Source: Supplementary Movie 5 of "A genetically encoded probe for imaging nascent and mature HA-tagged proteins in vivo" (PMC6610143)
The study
The authors build a single-chain antibody fragment ("frankenbody", FB) meant to bind the short HA epitope inside living cells, fuse it to different fluorescent tags, and test its uses for live imaging, including imaging of translation.

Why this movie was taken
It is part of testing differently coloured versions of the probe. A living U2OS cell was transfected with FB fused to HaloTag, made fluorescent with the far-red dye JF646, and with the reporter smHA-KDM5B-MS2, which encodes a tag of 10 HA epitopes at the N-terminus of the nuclear protein KDM5B. The single grey channel shows FB-Halo-JF646, both bound and unbound; the mRNA itself is not labelled. The translation inhibitor puromycin (0.1 mg/mL) was added at 1 min 40 s, right before frame 11. There is one panel of 60 frames, 10 s apart, from 0 to 9 min 50 s. Each time point was acquired as 13 z-planes 0.5 µm apart; the display is probably a maximum projection, but this is not stated for the movie. Field 66.56 × 66.56 µm; scale bar 10 µm.

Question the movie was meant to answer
How is the probe signal distributed in the cell, and does that distribution change or stay the same after puromycin is added?

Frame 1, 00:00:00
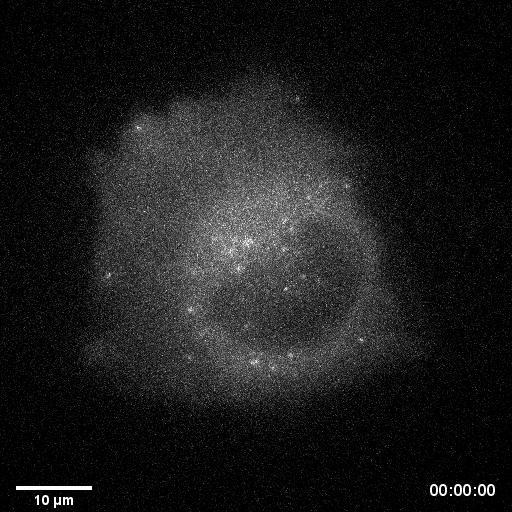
This U2OS cell is making an HA-tagged nuclear protein while carrying a fluorescent antibody fragment that can bind the tag as it emerges from the ribosome. The ten HA epitopes lie at the N-terminus of KDM5B, so they are translated first, and each nascent chain can collect several FB-Halo-JF646 molecules while the rest of this long protein is still being made. Several ribosomes on one mRNA should therefore concentrate probe into a diffraction-limited spot above the freely diffusing pool.

Before the drug, the cell shows both populations: a diffuse cytoplasmic haze, probably mostly unbound probe, and roughly twenty to twenty-five puncta, which together hold only about 1% of the cell's signal. Most sit around the nucleus, with a cluster beside it and a few near the cell edge, and they are probably translating mRNAs. The nucleus is darker than the cytoplasm around it, so little probe-bound mature KDM5B has accumulated there; the few spots over it could lie above or below it if this is a projection.

Because the mRNA is unlabelled, probe aggregates or dye trapped in vesicles could look the same. Puromycin tests this: it joins the growing peptide and releases it from the ribosome, so translation sites should lose their signal, whereas aggregates or trapped dye should persist.

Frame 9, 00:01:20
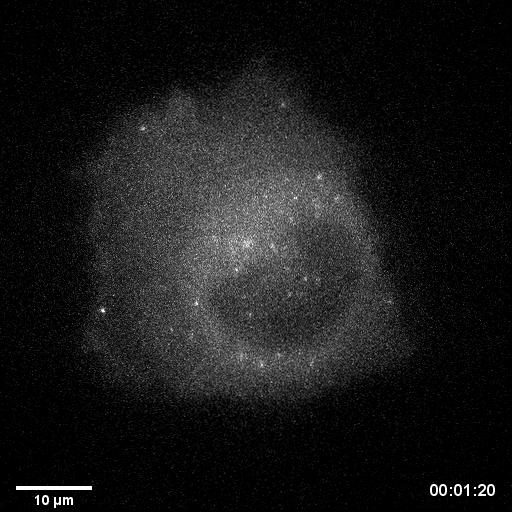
Before puromycin, probe-bound puncta persist at roughly the same number while they move through the cytoplasm, so the putative translation sites are near steady state. New initiation probably replaces finished chains on each mRNA, though individual ribosomes cannot be seen here. One spot near the cell margin wanders about 4 µm and returns almost to its starting place; another appears to travel a similar distance along the edge. Such movement fits free polysomes, but vesicles can also move this way, so motility alone does not identify them.

The cluster beside the nucleus, by contrast, barely moves. Its mRNAs may be crowded or tethered there, or it may be partly an aggregate or trapped dye. Single spots brighten and fade between frames, which could reflect focus and noise as much as ribosome load.

The nucleus stays dark and the haze is little changed, so bleaching has cost little over 80 s. The cell margin remodels modestly. This is the baseline for judging puromycin.

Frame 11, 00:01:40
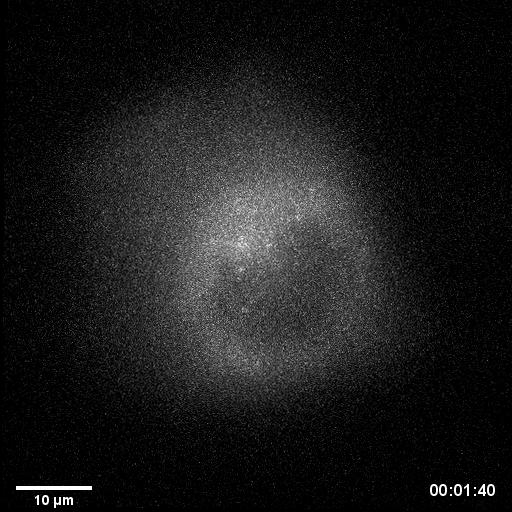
Puromycin has only just reached the medium, and this frame cannot yet show whether it has released nascent chains. At 1 min 30 s the cell still had its usual complement of puncta, including the bright one near the margin. Ten seconds later most are lost, but the cell margin and nuclear boundary blur at the same moment, so adding the drug probably shifted the focus.

Real release could be hidden in that blur. Puromycin must first enter the cell and join growing chains, and in other nascent-chain imaging, translation spots usually take tens of seconds to minutes to disappear.

The cluster beside the nucleus, a spot just below it and a faint one over the nucleus are still detectable, while the spots in the thin periphery are not. The survivors may simply lie at a height still in focus, perhaps above the nucleus, so their persistence does not yet mark them as aggregates. The test needs refocused frames.

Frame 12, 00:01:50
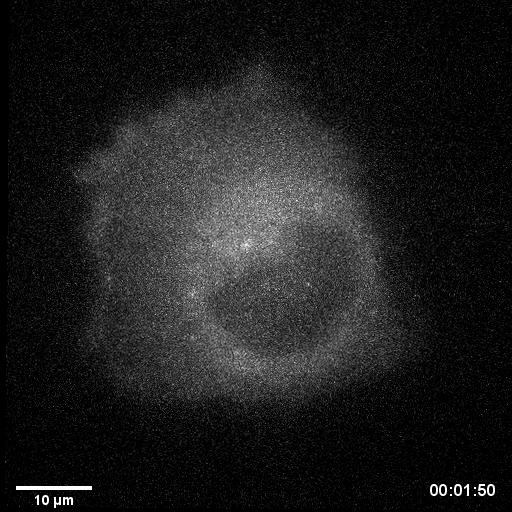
With focus largely restored, this cell has clearly fewer probe puncta than before the drug, which suggests that puromycin is already releasing nascent chains. The nuclear boundary and cell margin are readable again, yet only about seven spots stand out, the cluster included, against twenty to twenty-five at baseline. A spot at the nuclear edge and a faint one near the cell margin are visible again, so some of the loss at 1 min 40 s was indeed blur. The margin is still soft, however, and in this paper's companion movies with FB-GFP and FB-mCh most puncta are still detectable at this time after puromycin. Residual blur may therefore exaggerate the early loss here.

The cluster beside the nucleus persists as a compact bright spot. It may hold more nascent chains that have yet to be released, or be partly an aggregate or trapped dye.

Released chains would carry their probe into the diffuse pool, but all the baseline puncta together held only about 1% of the cell's signal, too little to brighten it visibly. The nucleus remains dark, so there is no visible nuclear build-up of probe.

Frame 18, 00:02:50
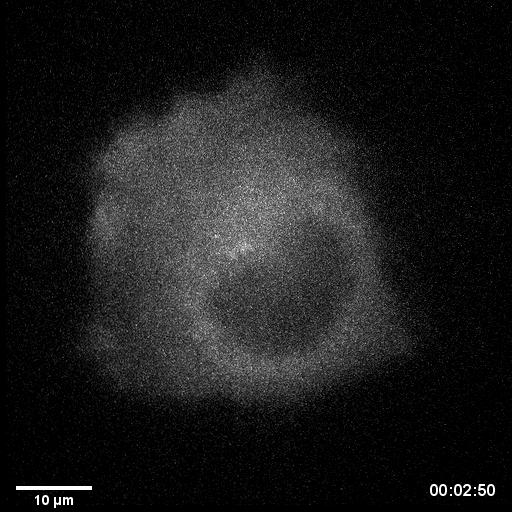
Puromycin has probably now released nascent chains from most of the mRNAs in this cell. The brighter spot at the nuclear edge and the faint ones over the nucleus and near the margin drop into the haze within about 10 to 20 s of the last note and do not clearly return over the next 50 s. This sustained loss, with the nuclear boundary at least as clear as before the drug, is hard to blame on the brief blur at drug addition and strengthens the case that most baseline puncta were translation sites.

The cluster beside the nucleus is the main exception. It resolves into two or three neighbouring spots that flicker but stay within about 2 µm, with one more faint spot nearby at 2 min 50 s. A second, much fainter spot also stays put at the nuclear rim, across the nucleus from the cluster. Surviving so long after the others makes aggregated probe or dye in perinuclear vesicles more likely for both, though slowly released chains remain possible.

The haze becomes about 10% brighter in the outer cytoplasm but not over the nucleus. The lost puncta held too little probe to account for this, so a changed focal position or cell thickness is more likely. The nucleus stays dark. One corner of the cell retracts by 1–2 µm, probably ordinary edge remodelling.

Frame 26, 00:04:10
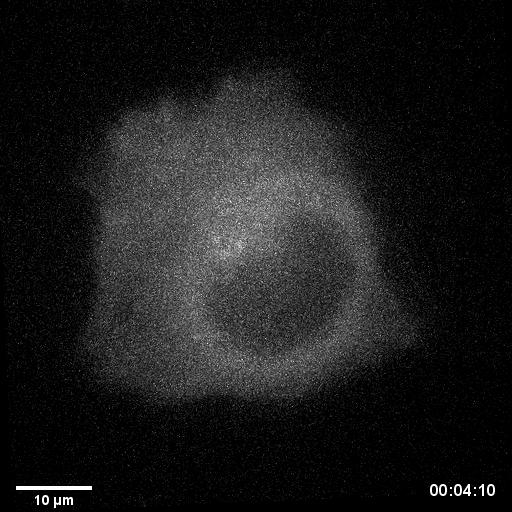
Translation of the reporter remains shut down in this cell. Two and a half minutes after puromycin, no distinct punctum has clearly returned to the outer cytoplasm, over the nucleus or along the margin. Puromycin stays in the medium, so any ribosome that initiates anew would probably lose its chain before the site gathers enough probe to stand out.

The cluster beside the nucleus still holds out. It stays compact with a bright core until about 3 min 40 s, then becomes a fainter, grainier patch about 4 µm across by 4 min 10 s. Perinuclear vesicles drifting apart or out of focus could do this, as could late release of chains; two frames of fading are too few to decide, given its earlier flicker.

The haze persists and the nucleus stays dark, so the lost spots do not reflect general loss of probe or dye. The cell stays spread and keeps remodelling its edge: a brighter marginal patch, perhaps a ruffle, fades and small protrusions change shape.

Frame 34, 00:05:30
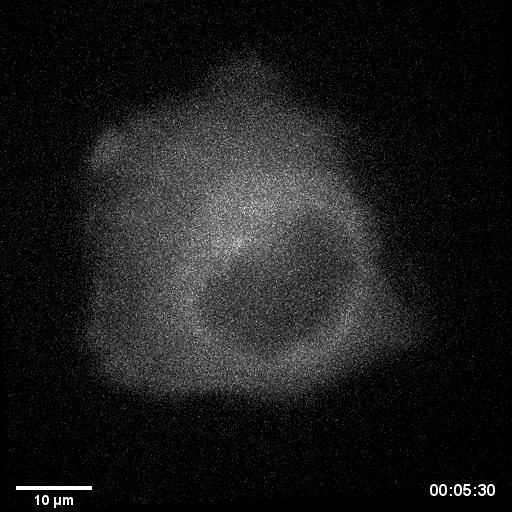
Translation of the reporter stays off nearly four minutes after puromycin: no distinct punctum reappears in the periphery or over the nucleus, and the nucleus stays dark.

The cluster beside the nucleus is still present. The fading at 4 min 10 s was mostly flicker, because bright grains return at the same place by 4 min 20 s and remain until about 5 min. At 5 min 20 s and 5 min 30 s the cluster is again a softer patch, which cannot yet be called loss. Staying put this long under the drug further weakens late release of chains and favours an aggregate or dye in perinuclear vesicles, although this channel cannot separate those two.

The cell edge is still active. One lobe extends about 2–3 µm into a blunt point, while a neighbouring corner gathers from about 4 min 40 s into a brighter fold a few micrometres long. It is probably a ruffle, where thicker cytoplasm holds more free probe, and is far too broad to be a single translation site.

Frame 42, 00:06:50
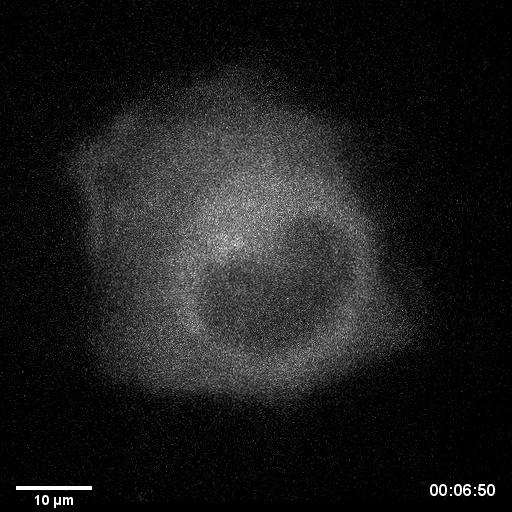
The reporter's translation stays off five minutes after puromycin: no distinct punctum returns to the periphery or over the nucleus, and the nucleus stays dark. The cell-wide haze is still there, so probe remains available to mark nascent chains if any were accumulating on mRNAs.

The cluster beside the nucleus has not been lost. The softening at 5 min 20 s to 5 min 30 s was flicker, since bright grains are back by 5 min 40 s and a patch about 4 µm wide remains at 6 min 50 s. It sits in a shallow indentation of the nucleus, where the centrosome, Golgi and lysosomes often gather in cultured cells. Trapped dye or aggregated probe could both collect there, so position does not separate them.

The edge keeps moving without new reporter synthesis. The bright fold disperses by about 6 min 10 s, then that corner pushes out roughly 3 µm with a brighter rim, probably a ruffling protrusion, while the nearby blunt lobe fades and seems to draw back.

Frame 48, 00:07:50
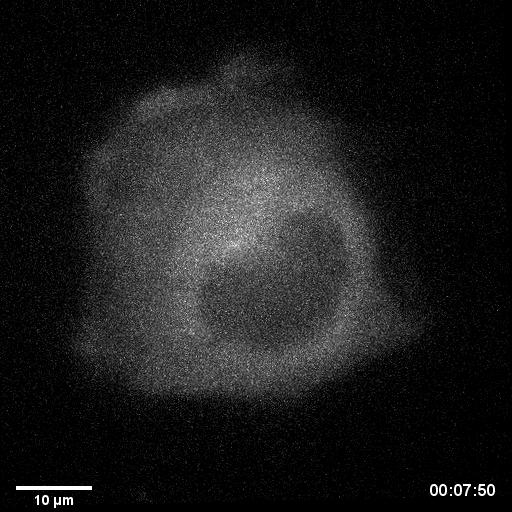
The reporter's translation stays off six minutes after puromycin: no distinct punctum returns to the periphery or over the nucleus, which is still dark. The cluster beside the nucleus persists in the indentation. By 7 min 50 s its brightest part is a compact grain about 2 µm wide against the nuclear edge, narrower than the patch at 6 min 50 s, but its history of flicker means this is not yet loss.

The actin-rich edge is probably cycling between protrusion and folding back. The ruffling corner gathers into a bright fold between 7 min and 7 min 30 s, then fades as that corner withdraws about 3 µm. The neighbouring margin begins to brighten at 7 min 10 s, and by 7 min 40 s it carries a fold several micrometres long. Free probe probably marks thicker cytoplasm in these folds. Such activity can run on existing proteins, so the lost puncta do not reflect a general collapse of the cell.

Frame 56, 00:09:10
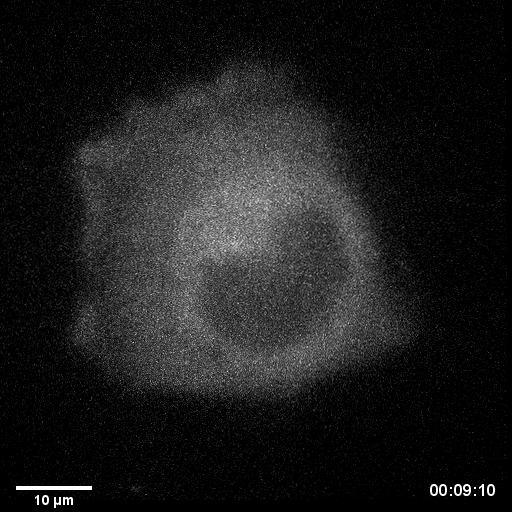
The reporter's translation remains off seven and a half minutes after puromycin: no distinct punctum returns to the periphery, the margin or over the nucleus. The nucleus also stays darker than the surrounding cytoplasm, so HA fragments released by the drug have not visibly carried probe into it. Those truncated chains may lack the sequences that import full-length KDM5B, or be too few to detect.

The cluster in the nuclear indentation persists, with bright grains at 8 min 30 s to 9 min and a softer patch at 9 min 10 s. Beneath its flicker it is slowly fading: its brightest grain now stands about a quarter less above the haze than it did at 2–3 min. The faint spot at the nuclear rim, still detectable until about 8 min, is no longer distinct. Such slow decline beside persisting haze could be bleaching of probe that does not exchange, or vesicles dispersing, and still favours aggregated probe or trapped dye over ordinary translation sites.

The edge completes another probable ruffling cycle. The marginal fold lengthens to a band of roughly 20 µm by 8 min 20 s, then broadens and fades over about the next 30 s. The adjacent rounded margin pushes out 2–3 µm, into a corner with a brighter rim by 9 min.

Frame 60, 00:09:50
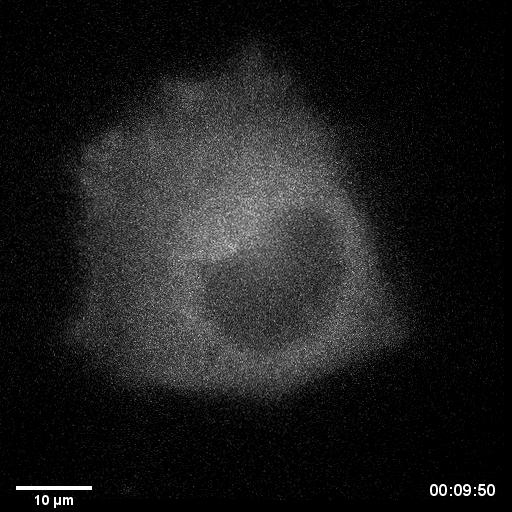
Translation of the reporter has not recovered by the end of the movie, more than eight minutes after puromycin. The cytoplasmic haze persists and no distinct punctum has returned to the periphery or over the nucleus. The cell has thus gone from haze plus twenty to twenty-five puncta to almost haze alone, as expected if most puncta were probe on nascent chains. In this single cell with unlabelled mRNA, that identity is inferred from drug sensitivity.

The cluster in the nuclear indentation softens at 9 min 30 s, then shows a small bright grain again at 9 min 40 s, fainter by 9 min 50 s. Its brightest grain stands about 40% less above the haze than before the drug, but its persistence still favours aggregated probe or trapped dye. The nucleus remains dark, with no visible import of probe-bound protein.

The cell margin still protrudes: one point extends 1.5–2 µm, mostly between 9 min 30 s and 9 min 40 s, while the rim of the ruffling corner softens. Actin-driven remodelling probably continues using existing proteins.

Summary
This U2OS cell translates an HA-tagged reporter whose ten epitopes emerge first, so FB-Halo-JF646 can gather on nascent chains while the long KDM5B sequence is still being made. From 0 to 1 min 30 s, roughly twenty to twenty-five puncta, probably translating mRNAs, stand above a haze of mostly unbound probe. Several move by micrometres, while a cluster beside the nucleus barely moves. Puromycin, added at 1 min 40 s, joins growing chains and releases them from ribosomes. Focus blurs at that moment, but by 1 min 50 s only about seven spots stand out, and within another 10–20 s most of those are gone. No distinct punctum returns to the periphery or over the nucleus by 9 min 50 s, so new chains probably cannot accumulate while the drug remains. The juxtanuclear cluster flickers and slowly fades but persists, and one faint spot at the nuclear rim stays detectable until about 8 min. The haze remains and becomes somewhat brighter, the nucleus stays darker than the cytoplasm around it, and the margin keeps remodelling.

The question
The probe's distribution changes after puromycin: haze plus many puncta becomes almost haze alone, with the nucleus dark throughout. The movie answers this clearly for this cell. The frames at 0 and 1 min 30 s show the baseline, 1 min 50 s the first readable loss, and 2 min 50 s to 9 min 50 s its persistence. The 1 min 40 s frame is too blurred to use, and 1 min 50 s may still be slightly soft, so exact release timing is uncertain. Persisting haze argues against wholesale bleaching. The movie alone only partly shows that the puncta were translation sites: the mRNA is unlabelled, there is no vehicle control, and the juxtanuclear cluster resists the drug. The paper's companion movies support that reading. FB-GFP puncta stay about equally numerous for 9 min 50 s in a cell without puromycin, whereas FB-GFP and FB-mCh puncta are largely lost within about 20–70 s of the drug, while spots in the labelled-mRNA channel remain in the FB-GFP cell.

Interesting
The cluster in the nuclear indentation outlasts nearly all other puncta by more than seven minutes, although its brightest grain ends about 40% lower above the haze than at the start. It could be aggregated probe or dye in lysosomes or Golgi-associated vesicles; I am moderately confident that it is not mainly nascent chains. Labelling mRNA with MCP, co-staining organelles and imaging dye in cells without HaloTag would separate these.

The haze brightens after puromycin, by about a tenth over the whole cell by the end. All the baseline puncta held only about 1% of the cell's signal, so released chains cannot explain it. Changed focus, cell thickness or display scaling are possible; a volume marker and raw stacks would tell.

The nucleus stays darker than the cytoplasm around it although the reporter encodes a nuclear protein. Mature KDM5B may be scarce soon after transfection, and the probe may enter poorly alone. The darkness is clear, the cause uncertain. Longer imaging, HA immunostaining and cells expressing probe without reporter would test this.

The margin keeps forming folds and protrusions for eight minutes under puromycin, so this remodelling probably runs on existing proteins. I am fairly sure the edge moves, less sure that the folds are actin ruffles or that their rate is unchanged. Labelled actin, a volume marker, and vehicle and Arp2/3-inhibitor controls would tell.

